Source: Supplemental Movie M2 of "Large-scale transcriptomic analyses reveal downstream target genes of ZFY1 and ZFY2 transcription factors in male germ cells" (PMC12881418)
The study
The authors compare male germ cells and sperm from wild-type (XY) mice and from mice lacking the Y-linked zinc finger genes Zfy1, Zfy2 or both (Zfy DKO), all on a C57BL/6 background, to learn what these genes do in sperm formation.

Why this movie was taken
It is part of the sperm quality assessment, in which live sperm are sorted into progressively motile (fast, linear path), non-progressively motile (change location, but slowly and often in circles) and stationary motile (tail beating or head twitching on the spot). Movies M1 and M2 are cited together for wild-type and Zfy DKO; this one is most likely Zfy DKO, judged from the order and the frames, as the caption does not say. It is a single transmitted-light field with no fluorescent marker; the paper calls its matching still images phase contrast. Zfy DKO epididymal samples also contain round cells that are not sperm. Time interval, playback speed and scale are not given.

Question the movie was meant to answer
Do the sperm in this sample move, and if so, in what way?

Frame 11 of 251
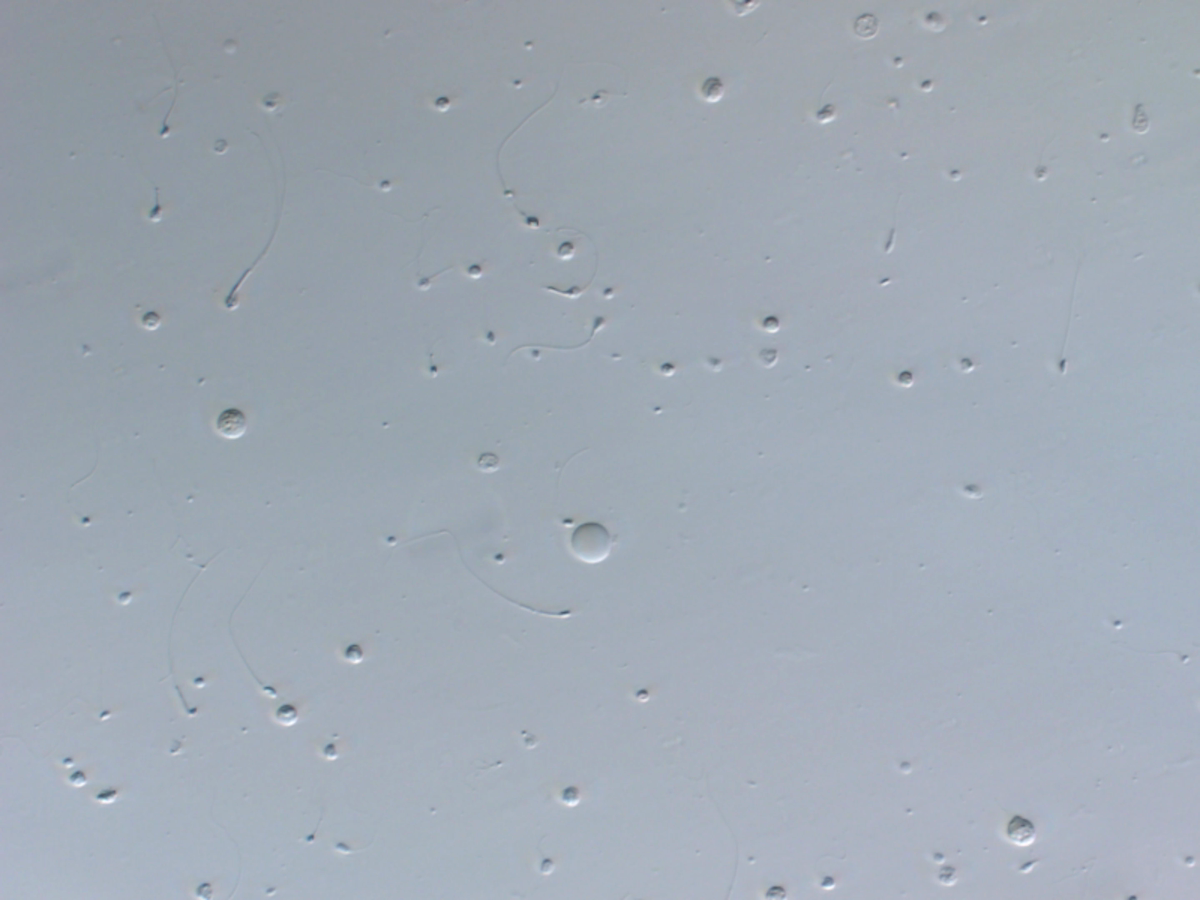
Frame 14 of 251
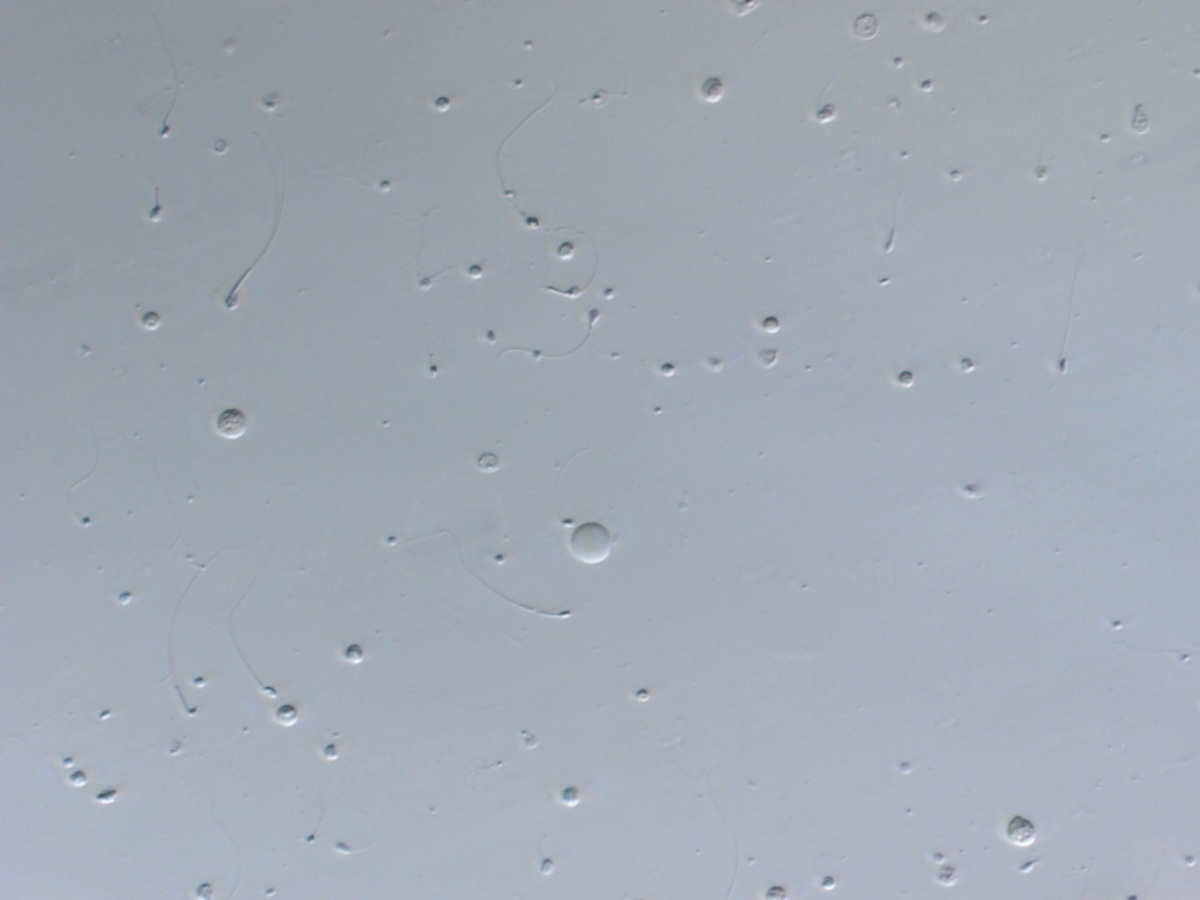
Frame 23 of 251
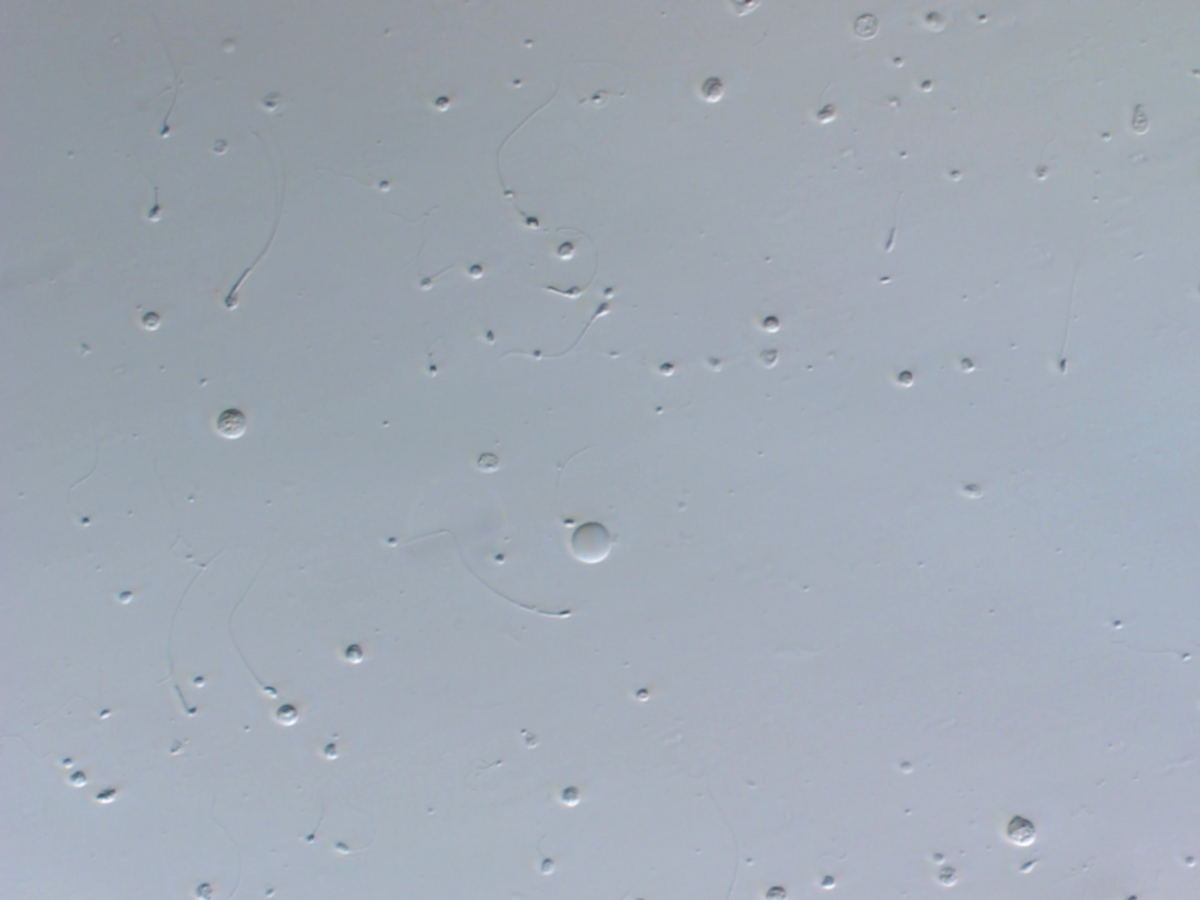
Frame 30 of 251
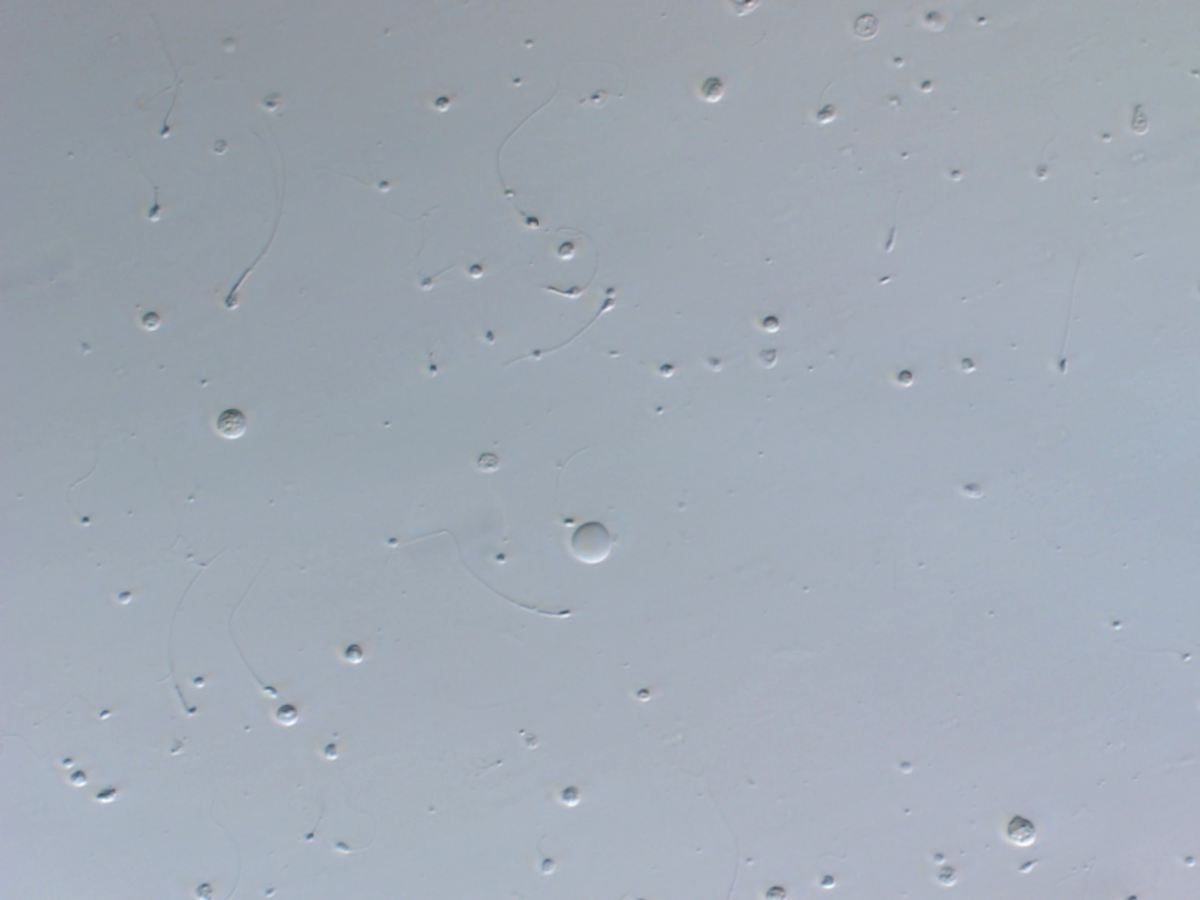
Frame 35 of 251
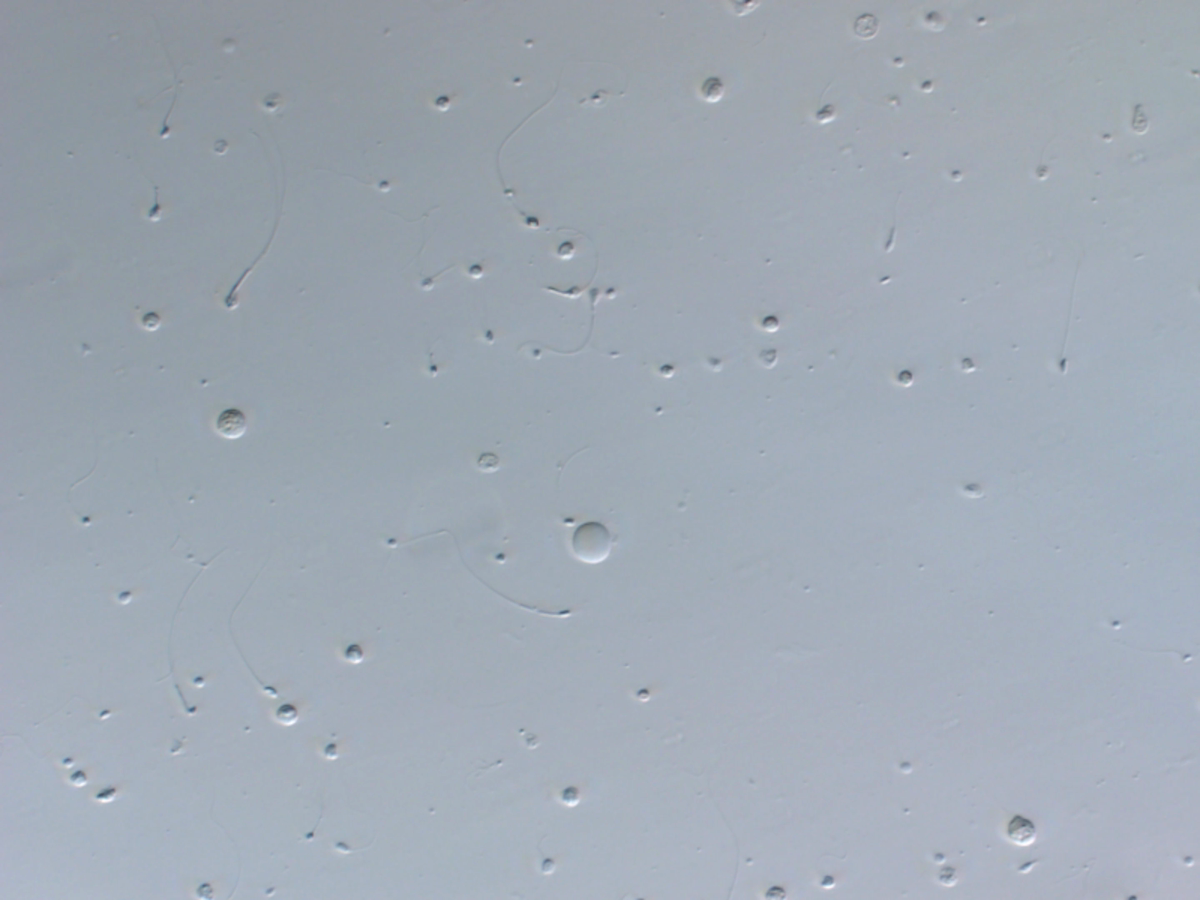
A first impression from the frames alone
The cell's course switches with the side of its bend, so a one-sided beat produces a zigzag rather than a circle. Seen in frames: the bulge behind the head faces away from the looped neighbour in about frames 11-52, 100-143 and 174-247, and toward it in about 53-99, 144-173 and from 248. The course is shallower when the bulge faces the neighbour and steeper when it faces away. Each switch takes only a frame or two and then lasts many beats. By the noted boundaries the complete episodes last about 42, 47, 44, 30 and 74 frames, far longer than the roughly three-frame apparent beat. Established knowledge: mouse sperm with an asymmetric beat can roll by half turns (PMC4354980). Inference: intermittent rolling may be the only thing that stops this weak cell from circling in place, so roll frequency rather than beat strength could decide whether a defective sperm is scored as stationary, circling or non-progressive.

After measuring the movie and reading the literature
A weak mutant sperm's beat keeps switching sides
The one swimming sperm in this mutant sample keeps its tail bent to one side for tens of frames, then flips to the other side, and seems to turn slowly toward whichever side it is bent; normal mouse sperm are already known to behave this way when they roll over only now and then.

What is missing comes first. Nothing here shows which face of the head is up, so rolling is inferred; there is one cell, no usable wild-type control and no frame interval.

The sample is Zfy DKO. One sperm near the centre beats and creeps forward, and I traced it through all 251 frames. Its bend stays on one side for about 42, 47, 44, 30 and 74 frames and then changes side. Of six switches, five are abrupt in sign; the one near frame 52 is a relaxation over frames 42-52, while the head crosses a debris bead. Within an episode the beat alters the size of the bend but almost never its side. The head course alternates in 5 of 5 complete episodes: 88, 13, 67, 24 and 74 degrees. The first reader's observation therefore stands.

Its meaning needs narrowing. The middle of the flagellum runs at 39, 38, 30, 47 and 58 degrees and does not alternate; head position tracks the head's offset from the body at r = 0.94. Much of the zigzag is the head being carried across the body line. A smaller steering effect is likely but borderline: with bend change held constant, the body axis turns toward the bend in 5 of 5 episodes, p = 0.044-0.072 over five axis definitions, but 4 of 5 with the most distal one. The curvature of the head path within episodes does not follow the rule consistently, and the shift test on head course was not significant.

Sparse rolling is the best explanation, at about 65%. The bend mirrors cleanly, the head looks altered near three of six switches, and head outline differs weakly between modes. Against it, a sustained straight tail appears clearly at only two of six switches, and no brightness flash was found. A change of mean curvature without a roll, or surface contact, could do the same.

The claim that rolling alone keeps this cell from circling in place is unsupported: at the measured rates a circle would take some 800 frames or more, and the body advances all the time. That rolling sets motility class is untested here.

The wild-type movie is not a valid control: doubled tails spoil the traces, and one of three cells turned against its mean bend. The paper gives motility classes only; its other supplement is a gel and blot. Sparse rolling with abrupt course changes is already described in wild-type mouse sperm, and rolling against circling in bovine sperm. What is left as new is one example in one Zfy DKO cell.

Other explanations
1. Flagellar mean curvature changes sign without a roll (about 20%). For: bend amplitude regrows over ~10-20 frames after some switches; gradual change at 42-52; no straight interval at several switches. Against: head appearance changes with the mode.
2. Debris or surface contact imposes the switches (about 12% as sole cause). For: 1 of 6 switches (42-52) coincides with the head crossing a bead, and the tail lies by a bead at ~100. Against: no bead at the head at 143, 173 or 247. Intermittent surface adhesion is not excluded.
3. Aliasing of the beat produces false one-sidedness (about 3%). Against: all sampled phases within an episode share a sign, and it reverses cleanly.
4. Geometry alone, the head being carried across the body line: accounts for much of the head zigzag, compatible with rolling or rival 1. It is also the full account of the course change if the borderline turning effect is chance.

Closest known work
Nearest: PMC4354980 (opened, passages). Wild-type mouse sperm; head side sets the direction of turning of an asymmetric beat, and 'sparse rolling produced abrupt changes in swimming trajectories' after several beats (Fig. 4F), with straight tails and brighter heads at the roll. Same: long one-sided episodes, abrupt mirror switches. Differs: wild type, high-speed, head side resolved, clear circles. Left as new: only that one Zfy DKO sperm shows the same pattern.
PMC8387022 (opened, passages): bovine sperm; infrequent rolling switches CW/CCW, and rolling separates progressive from circular swimming, so the first reader's general inference is already published.
PMC9502204 (opened, passages): mouse sperm without rolling circle; cites mutants with altered rolling.
PMC5362262 (opened, passages): CatSperz-null mouse sperm have altered rotation rate.
PMC5287576 (opened, passages): Zfy1/2 DKO 1.0% motile, deformed; no rolling found in the passages.
PMC4713206 (opened, passages): Zfy2 in head and tail shape; no motility results found.
PMC6023239 (not opened, abstract only): alternating roll chirality in mouse sperm.

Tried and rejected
Cuts or drift (rejected). Head zigzag as a whole-body zigzag (rejected). Circular-shift test of head course (not significant, rank 0.09). Head brightness flash at switches (not found). Head lateral centroid as a hook test (follows bend, uninformative). Straight tail at every switch (only 2 clear of 6). Bend-controlled turning (p 0.044-0.072; distal axis 4 of 5). Quadratic fits to head course within episodes do not turn consistently toward the bend: start/end directions 57/105, -5/42, 67/68, -1/61, 88/41 deg, so 3 of 5 (both negative episodes but not all positive ones) do not agree. Wild-type traces in M1 (doubled tails; track 2, mostly positive bend, curved clockwise at -0.97 deg/frame, opposite to the rule).

